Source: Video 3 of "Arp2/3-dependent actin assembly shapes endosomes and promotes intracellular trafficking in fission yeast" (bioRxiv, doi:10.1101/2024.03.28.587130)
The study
The authors use live super-resolution imaging, electron tomography and an Arp2/3 inhibitor to ask whether the Arp2/3 complex, which nucleates branched actin networks, has any role at endosomes in Schizosaccharomyces pombe.

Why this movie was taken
It co-images an Arp2/3 subunit and an endosomal marker in living, untreated, otherwise wild-type cells. GFP-Syb1 is a SNARE that cycles between the plasma membrane and early endosomes and is used here to mark endosomes. Arc5-mCherry is a subunit of the Arp2/3 complex. Three panels show the same field: left, GFP-Syb1 (grey); middle, Arc5-mCh (grey); right, merge with GFP-Syb1 in green and Arc5-mCherry in magenta. Airyscan line-scan imaging, 0.9 s per frame, 92 frames. Settings were chosen so that a strain with GFP-Syb1 alone gave no magenta signal, so even weak magenta is likely to be real. Scale bar 2 µm.

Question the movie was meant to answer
Where are the Arc5 and Syb1 signals in the cell, how does each behave over time, and what is their spatial relationship, if any?

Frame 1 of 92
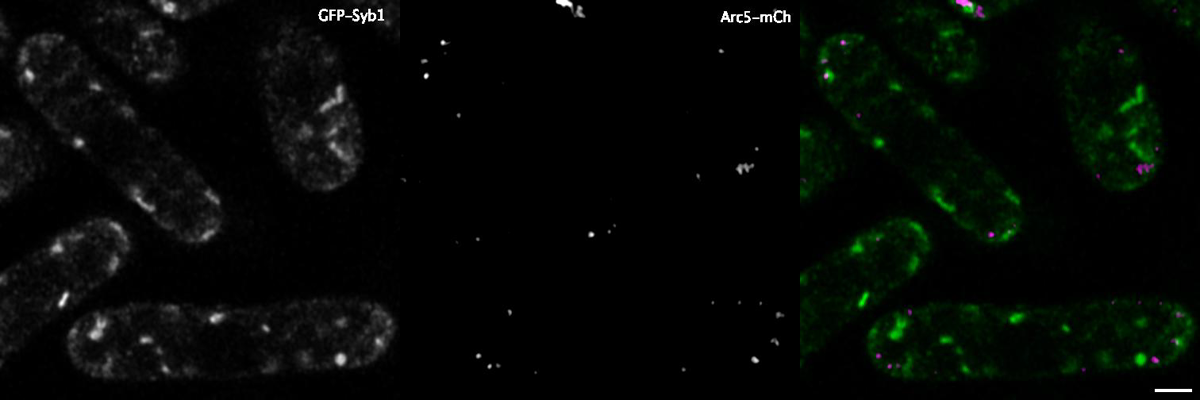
These fission yeast cells are recycling membrane, mostly at their growing ends. Secretory vesicles carry the v-SNARE Syb1 to the plasma membrane, and endocytosis returns it to early endosomes for re-export. In other work on fission yeast, the Arp2/3 complex nucleates branched actin at endocytic patches, where the force of assembly bends the membrane inward against high turgor. The actin of each patch lasts about 20 s [PMC6977972], and the patch moves in by about 0.2 µm before scission, then wanders as a free vesicle [PMC6908435]. The open question is whether Arp2/3 also acts later, on the endosomes themselves.

At this moment Syb1 is spread over several compartments: a faint rim concentrated at the tips, round puncta, and rods or bent tubules up to roughly 2 µm long, probably endosomal cisternae or tubules seen edge-on. Arc5 is much sparser, in compact spots mostly near the cortex at cell ends, as expected for endocytic patches, plus a larger cluster near the oval cell's side. Most Arc5 spots lie apart from the large Syb1 structures, but a few overlap or touch Syb1 signal at a tip. One optical section cannot tell whether these are patches beside Syb1-rich plasma membrane or Arp2/3 on an endosome; joint movement and Arc5 lifetime would help distinguish them.

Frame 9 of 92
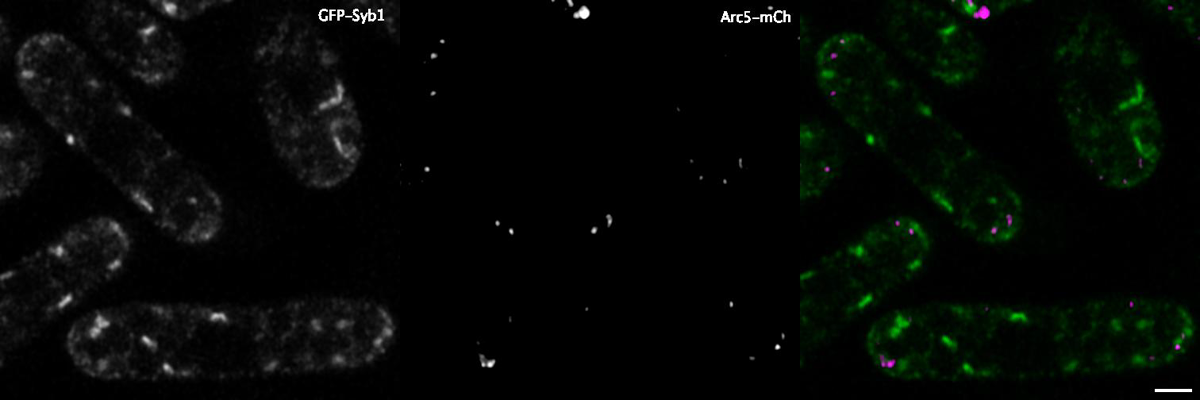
Over these 7 s the cells keep remodelling Arp2/3 spots faster than their endosomal compartments. The large Syb1 rods and branched structures persist, pivoting and bending as mobile membranes would, while Arc5 spots brighten, fade and appear near the tips. At the lower cell's left end, separate spots give way to a bright cluster, probably several endocytic patches assembling close together. The Arc5 cluster at the oval cell's side breaks up within a frame, but spots keep lighting up and fading at the same stretch of cortex for the whole interval, so it is better read as a hotspot of patches than as one compartment.

One Arc5 spot is more informative. It starts at the cortex beside the lower cell's branched Syb1 structure, drifts inward by roughly 0.4-0.5 µm, and dims as it reaches the end of a Syb1 branch. In other work fission yeast patches release their vesicle after about 0.2 µm of inward travel [PMC6908435], so this fits a freed endocytic vesicle meeting an endosome and perhaps losing its actin, though the spot could instead be leaving the focal plane. Most Syb1 rods carry no detectable Arc5, so such contacts look brief and local.

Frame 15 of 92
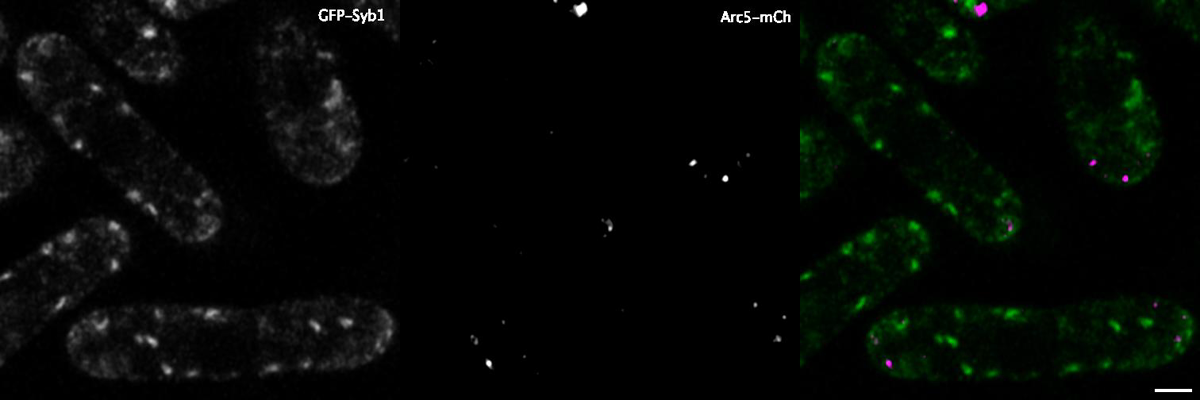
The Arc5 spot that came in from the cortex is still with the branched endosome at the lower cell's left end, so its dimming on arrival was not simple coat loss. It rebrightens within a second and sits on the end of one Syb1 branch for about two frames. It then drops to faint traces for two frames, and a weak Arc5 spot lies on the shrinking Syb1 structure, about 0.3 µm further in, through the last two frames. The same vesicle docking and carrying residual Arp2/3 could explain this, as could a fresh assembly on the endosomal membrane; the break in the track leaves both open.

The neighbouring cortical cluster resolves into one bright spot, then weakens, consistent with patches merging and disassembling. At the upper rod cell's lower tip, Arc5 spots regroup and one comes to overlap Syb1 slightly inside the cortex. The oval cell lights up a row of cortical Arc5 spots within about 2 s, while its long curved Syb1 tubules shorten or leave focus some distance away. A lateral Syb1 rod in the upper cell seems to separate into two pieces without detectable Arc5, so Arc5 does not accompany every endosomal shape change.

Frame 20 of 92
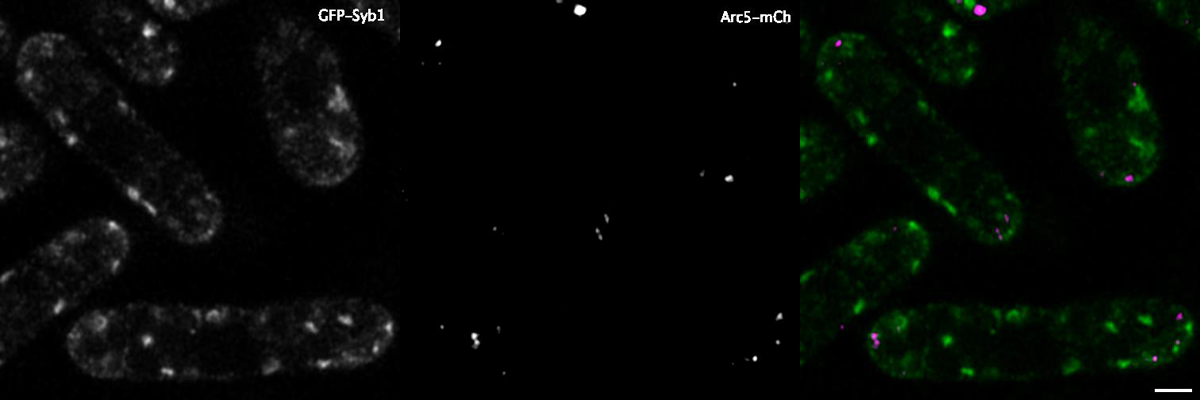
Arc5 now lies on the lower cell's left endosome rather than only at its rim. As the branched Syb1 structure opens into a ring-like profile, a weak Arc5 spot is absent for one frame, then stays on the profile for the last four frames and moves about 0.3 µm deeper, to roughly 1.1 µm beneath the cell edge. Moving with the membrane at that depth fits Arp2/3 on the endosome. Because a cortical spot had travelled to this same structure a few seconds before, an arrived endocytic vesicle is as likely as local recruitment.

The same cell end shows patch turnover more clearly. The bright cortical Arc5 spot on its lower side vanishes within about a second, while a weak neighbour at the tip grows over about 3 s into a bright, two-lobed cluster, as expected of separate patches at different stages. In the oval cell, the cortical row dwindles to essentially one bright spot, and the upper rod cell gains a patch at its far tip.

Two mid-cell Syb1 rods meet and become one compact body without detectable Arc5, through fusion or rotation out of plane. The upper cell's lateral Syb1 pieces stay end to end across a dim gap that never closes fully, so they may be separate or joined by a thin neck.

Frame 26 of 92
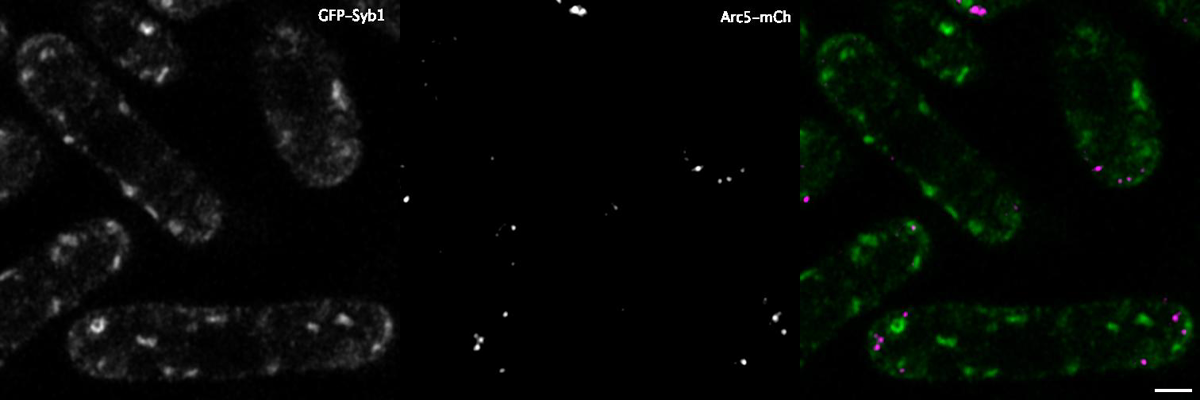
The lower cell's left end keeps a hotspot of endocytic patches going while its neighbouring endosome compacts. The two-lobed Arc5 cluster peaks around 2 s into the interval, then rearranges into three spots at the tip, as expected if neighbouring patches start and finish at different times. The loose Syb1 ring tightens over the last 2 s into a bright ring with a dark centre, probably a cup or a vesicle-like endosome in cross-section. It carries little or no Arc5 while doing so; only at the end does an Arc5 spot appear between it and the cortex, close but not clearly on it.

The neighbouring left cell gives better overlap: weak Arc5 recurs on a Syb1 structure just inside its tip for several seconds, then brightens. This could be Arp2/3 on an endosome or a patch at Syb1-rich plasma membrane.

Two other endosomes change without Arc5. The lower cell's mid-cell body reopens within a second into a rod, then a dumbbell, favouring rotation or transient contact over fusion. In the upper cell, the gap between the lateral Syb1 pieces falls to background and they draw apart, which supports true separation.

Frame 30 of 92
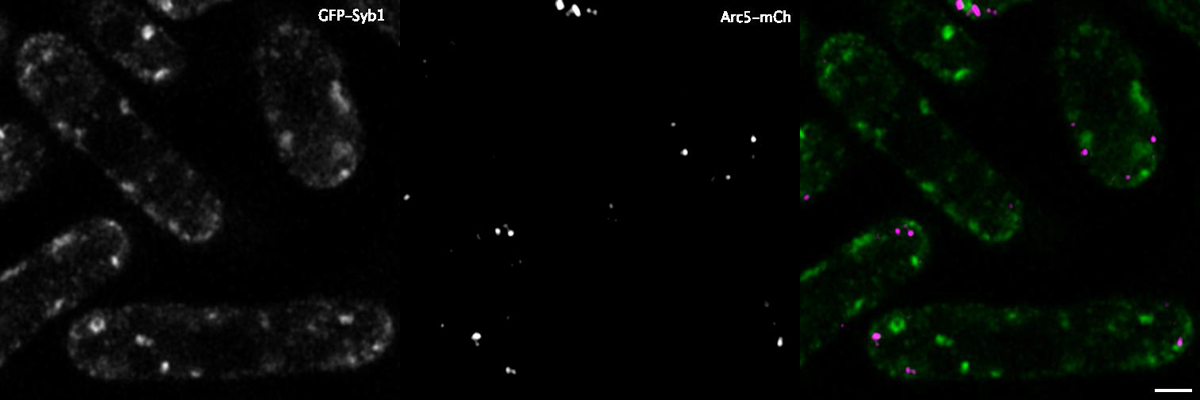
The neighbouring left cell now gives the best evidence so far for endocytic internalisation. The Arc5 spot that overlapped Syb1 at its tip brightens, then drifts roughly 0.3 µm inward over about 3 s, while the Syb1 cap stays at the cortex. Losing overlap this way favours a patch leaving Syb1-rich plasma membrane over Arp2/3 riding an endosome, one of the options I left open. A second Arc5 spot lights up beside it within a second and stays nearly in place, perhaps a patch at another stage.

At the lower cell's left end, the Syb1 ring persists while an Arc5 spot touches its rim for about a second and vanishes; only a faint trace returns nearby. The contact is too short to show whether Arp2/3 was recruited there or a patch was passing. The tip's three Arc5 spots converge into one bright body.

The oval cell's cortical row fades, and new spots appear along its sides, one against a Syb1 body. The mid-cell dumbbell parts and rejoins without Arc5.

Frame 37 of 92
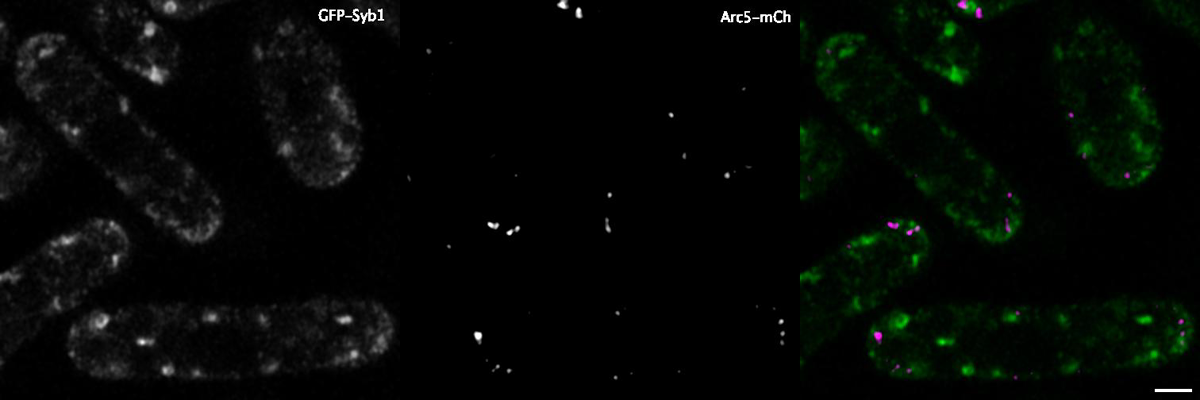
Growing tips keep starting endocytic patches, while the clearest Arc5-Syb1 overlap is away from the tips. In the lower cell, an Arc5 spot appears on a Syb1 body under the mid-cell side, brightens over it within about a second, dims, and is still at its end in the current frame. It lies 0.4-0.7 µm beneath the cell edge, an ordinary patch depth, so a patch over an endosome would look the same as recruitment.

In the neighbouring left cell, two Arc5 spots become four within about a second, then regroup into two close pairs along the tip. One member of the nearer pair appears weakly around 4-5 s into the interval and brightens over Syb1 at the tip, so it is probably another patch on Syb1-rich plasma membrane.

At the lower cell's left end, the Arc5 body splits into two spots, then becomes one again, so it is probably several crowded patches. The Syb1 ring briefly fills in, then opens into a C and loses definition. Only faint Arc5 flickers beside it just before, and none is evident as it opens, so a rotating cup is as likely as remodelling.

In the oval cell, the Arc5 spot against a Syb1 body persists for several seconds, then fades while the Syb1 body remains, so the contact was temporary.

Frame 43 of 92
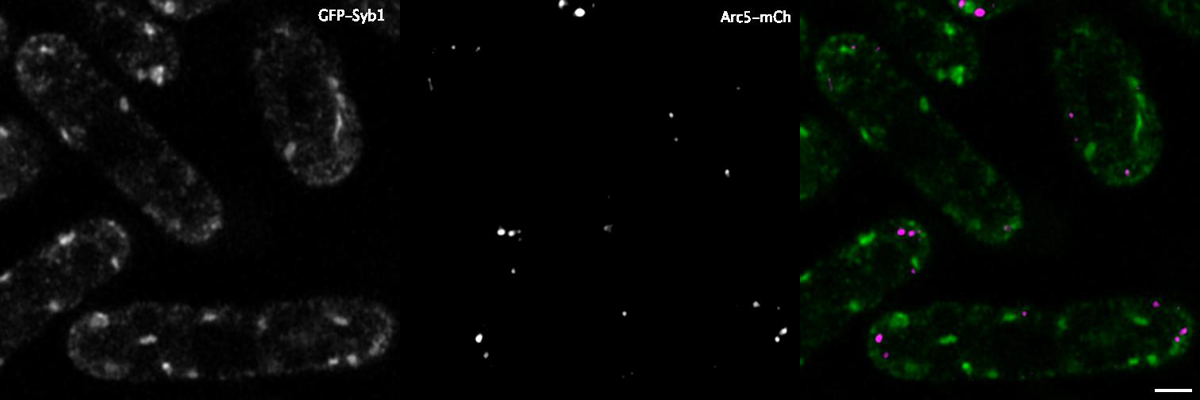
The neighbouring left cell repeats the inward step, strengthening the endocytic reading. Its farther Arc5 pair condenses into one spot that drifts roughly 0.5 µm inward and along the tip, ending beside the other pair's bright member. The weaker Arc5 signal over tip Syb1 fades without visibly moving in, so I cannot confirm that it internalised.

Three endosomes are touched by Arc5. At a Syb1 rod just inside that tip, weak spots appear at both ends for one frame, then one returns at the lower end and brightens over the last second. The spot at the lower cell's mid-cell Syb1 body stays beside its end throughout, flickering and up to 0.4 µm away. In the oval cell, a spot moves about 0.4 µm deeper within 2 s onto the lower Syb1 piece and fades within another second, as an arriving vesicle might. Each could instead be recruitment.

The lower cell's Syb1 ring breaks into puncta as an Arc5 spot appears just beyond one of them, then re-forms within a second, so tumbling through focus remains plausible.

In the oval cell, two elongated Syb1 pieces become continuous within about a second as a curved tubule roughly 4 µm long. Arc5 is absent along it apart from a faint spot at its upper end, so joining, extension or entry into focus did not need a visible Arc5 coat.

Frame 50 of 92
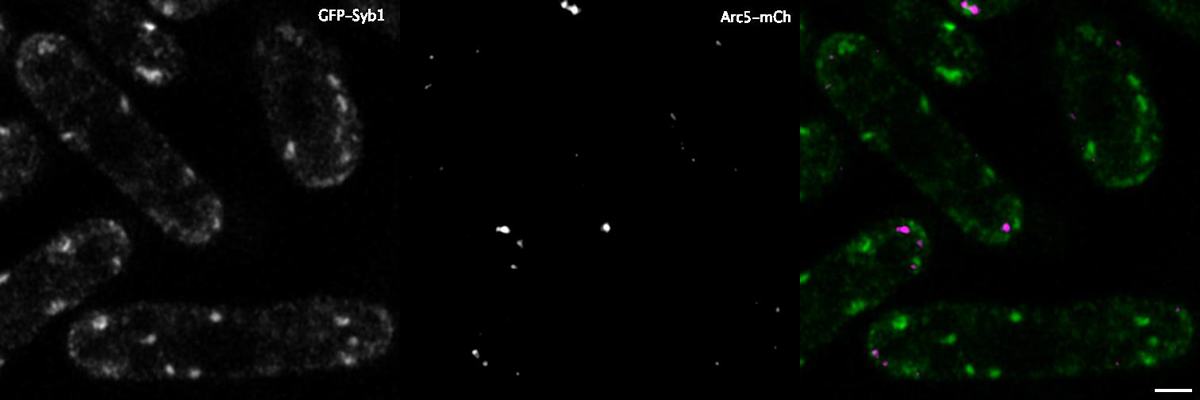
The upper rod cell keeps a long-lived Arp2/3 structure going at its lower tip. Arc5 over Syb1, already there before this interval, recovers from a brief dip within a second, becomes V-shaped, then condenses into one bright spot, perhaps neighbouring patches merging. It holds its place just inside the Syb1-rich cortex without moving clearly inward, and no discrete Syb1 body travels with it, so a patch site near Syb1-rich membrane remains most likely.

The lower cell shows two contacts ending. Arc5 leaves the end of its mid-cell Syb1 rod within 2 s, and the rod later pivots and rounds up without it. At the right end, an Arc5 spot overlaps Syb1 puncta for several seconds while sliding about 0.3 µm along the cortex, then disappears, consistent with a patch beside an endosome or local recruitment.

The left neighbour's Arc5 at its small Syb1 rod peaks and vanishes within a second, then returns at the same end and recurs through the current frame. Recurrence suggests a repeated assembly site, either on the rod or in the cortex next to it.

The oval cell's long tubule becomes a row of puncta through fragmentation or tilting out of focus. Arc5 touches only its upper, cortex-facing end for a few seconds.

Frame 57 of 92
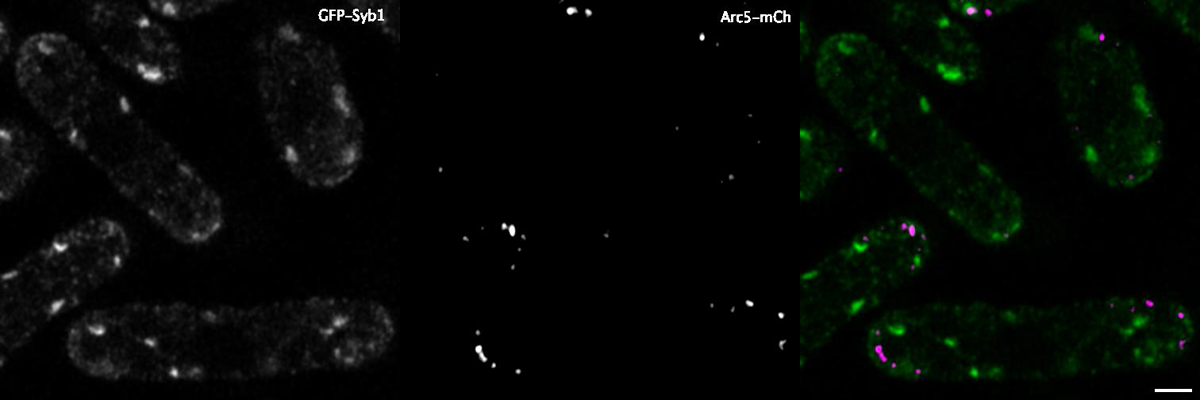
The growing ends keep turning over endocytic patches: the upper rod cell takes one apart while the lower cell builds more. The upper cell's Arc5 spot fluctuates, then drops sharply after about 5 s without having moved clearly inward, while Syb1 beside it remains. A weak spot is left roughly 0.3 µm nearer the cortex, probably a separate patch. At the left neighbour's tip, two Arc5 spots converge. The deeper one slides about 0.5 µm along the tip and toward the cortex to meet the other, so this is not another internalisation; crowded patches changing brightness could look the same.

That cell's small Syb1 rod keeps drawing Arc5 to the same end, where it flares around 3 s, vanishes and faintly returns. It abuts the rod rather than covering it, so repeated local recruitment or neighbouring cortical patches could explain this. Another weak spot appears beside a curved Syb1 body only in the current frame.

The lower cell's left endosome changes from a loose ring to a crescent while Arc5 nearby stays cortical and separate, and several Arc5 spots light up at its opposite end in the last 2 s.

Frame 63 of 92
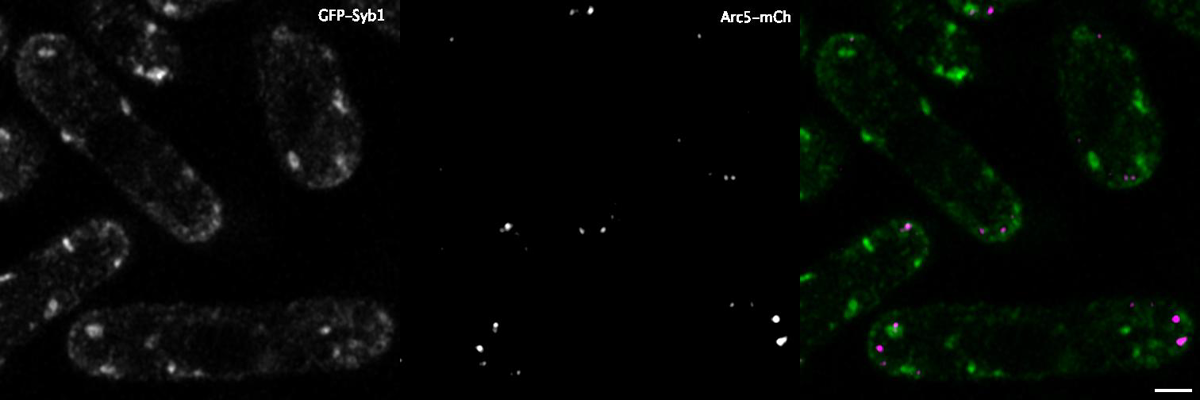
The lower cell now gives the clearest candidate yet for Arp2/3 on an endosome. Its Syb1 crescent fills into a round body within a second and stays that way for about 4 s while Arc5 patches remain apart at the cortex, with only a one-frame trace of Arc5 on the body. Arc5 then appears on the body and, by the next frame, becomes a bright compact spot on its edge, about 0.9 µm beneath the cell edge and deeper than most patches. No patch can be followed inward to it, which favours local assembly, though one could have arrived from another focal plane. The body had already rounded up, so this Arc5 did not cause that change.

Contacts in the left neighbour are shorter: Arc5 beside the curved Syb1 body lasts about two frames, and at the small rod it disappears, returns once on the inner side, then is gone. That cell's tip cluster shrinks to one main spot. At the lower cell's opposite end, Arc5 stays gathered in two bright cortical clusters that keep changing shape. One nearly fades and is bright again a frame later, too fast for ordinary turnover, so axial movement or a new patch is possible.

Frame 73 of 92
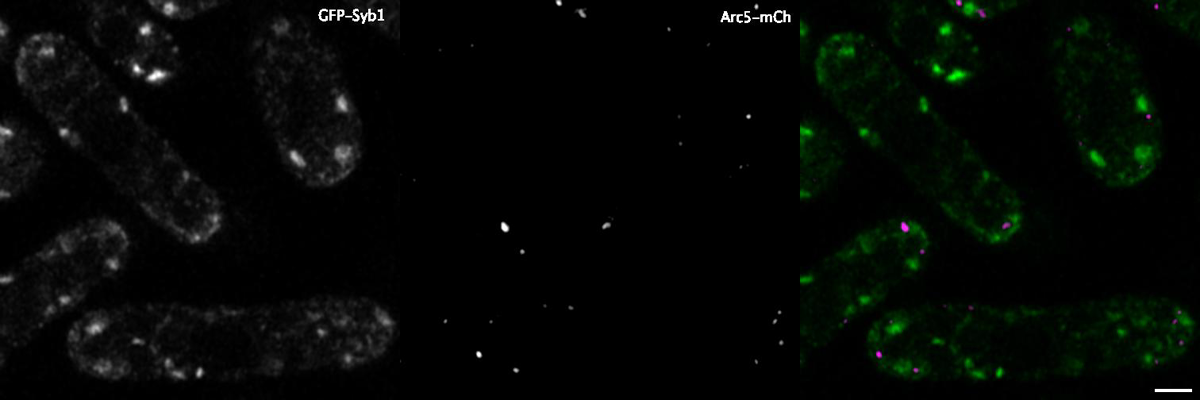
The lower cell's endosome holds Arc5 on its profile longer than any so far, strengthening the case for Arp2/3 on endosomal membrane. One compact spot stays with the Syb1 body for about 6 s, sliding in small steps from the outer edge to the side facing the cell interior, 1.0-1.4 µm beneath the cell edge, while patches at the cortex stay separate. The unbroken track favours one mobile spot over successive assemblies. It rebrightens, then is lost within a frame. Meanwhile a weak spot at the cortex on the body's other side moves about 0.2 µm inward to the Syb1 edge, like an arriving patch, so that second contact has a different origin.

A nearby Syb1 body under the lower side has Arc5 beside its end for about 9 s, but at ordinary patch depth. Just inward, Syb1 forms a Y, then a rod, then links for a moment with that side's tubules into a curve about 4 µm long, with no Arc5 along it.

Cortical turnover continues: at this cell's opposite end one bright body is gone within about 5 s, while the other dims and flickers but persists. In the left neighbour, a new Arc5 spot lasts several seconds at the cortex, clearly separated from the small Syb1 rod.

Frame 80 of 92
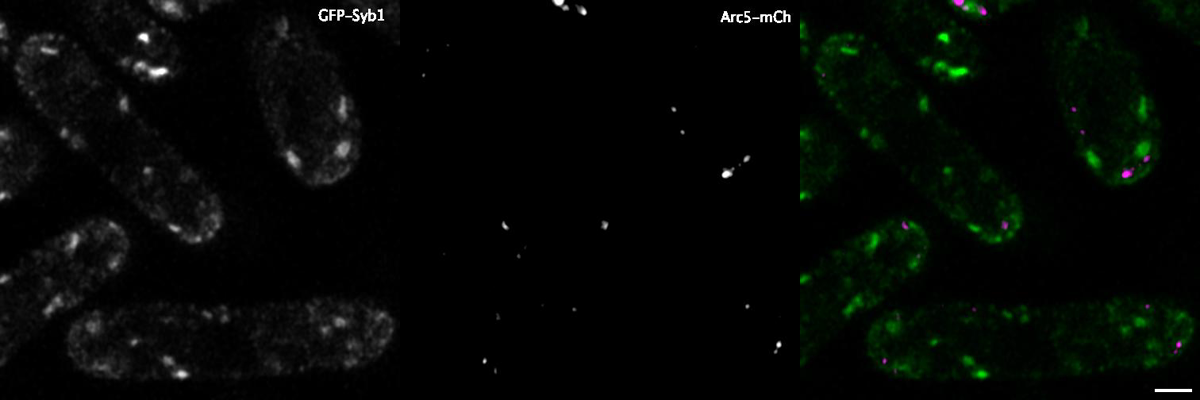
Arc5 returns near the lower cell's left endosome, but from the cortical side. The spot that had moved in to its outer edge becomes two bright spots within a second and is almost gone by the next frame. About 3 s later another spot appears, brightens for about a second and fades, now at ordinary patch depth and separated from the Syb1 body by up to 0.5 µm. Cortical patches beside the endosome explain this second episode better than Arc5 on its membrane. The Syb1 body looks flatter meanwhile, which rotation could explain.

The oval cell switches its tip from a few weak spots to a row of Arc5 bodies, probably patches initiating together. Its brightest member dims sharply for one frame and recovers, too fast for full turnover, so axial movement probably contributes.

In the upper rod cell, Arc5 forms a short arc, then condenses into one spot that fluctuates and dims without moving inward. The left neighbour's small rod gains Arc5 again, this time directly on its tip-facing end, in the last two frames. A cortical spot farther back brightens and then drops out in the current frame.

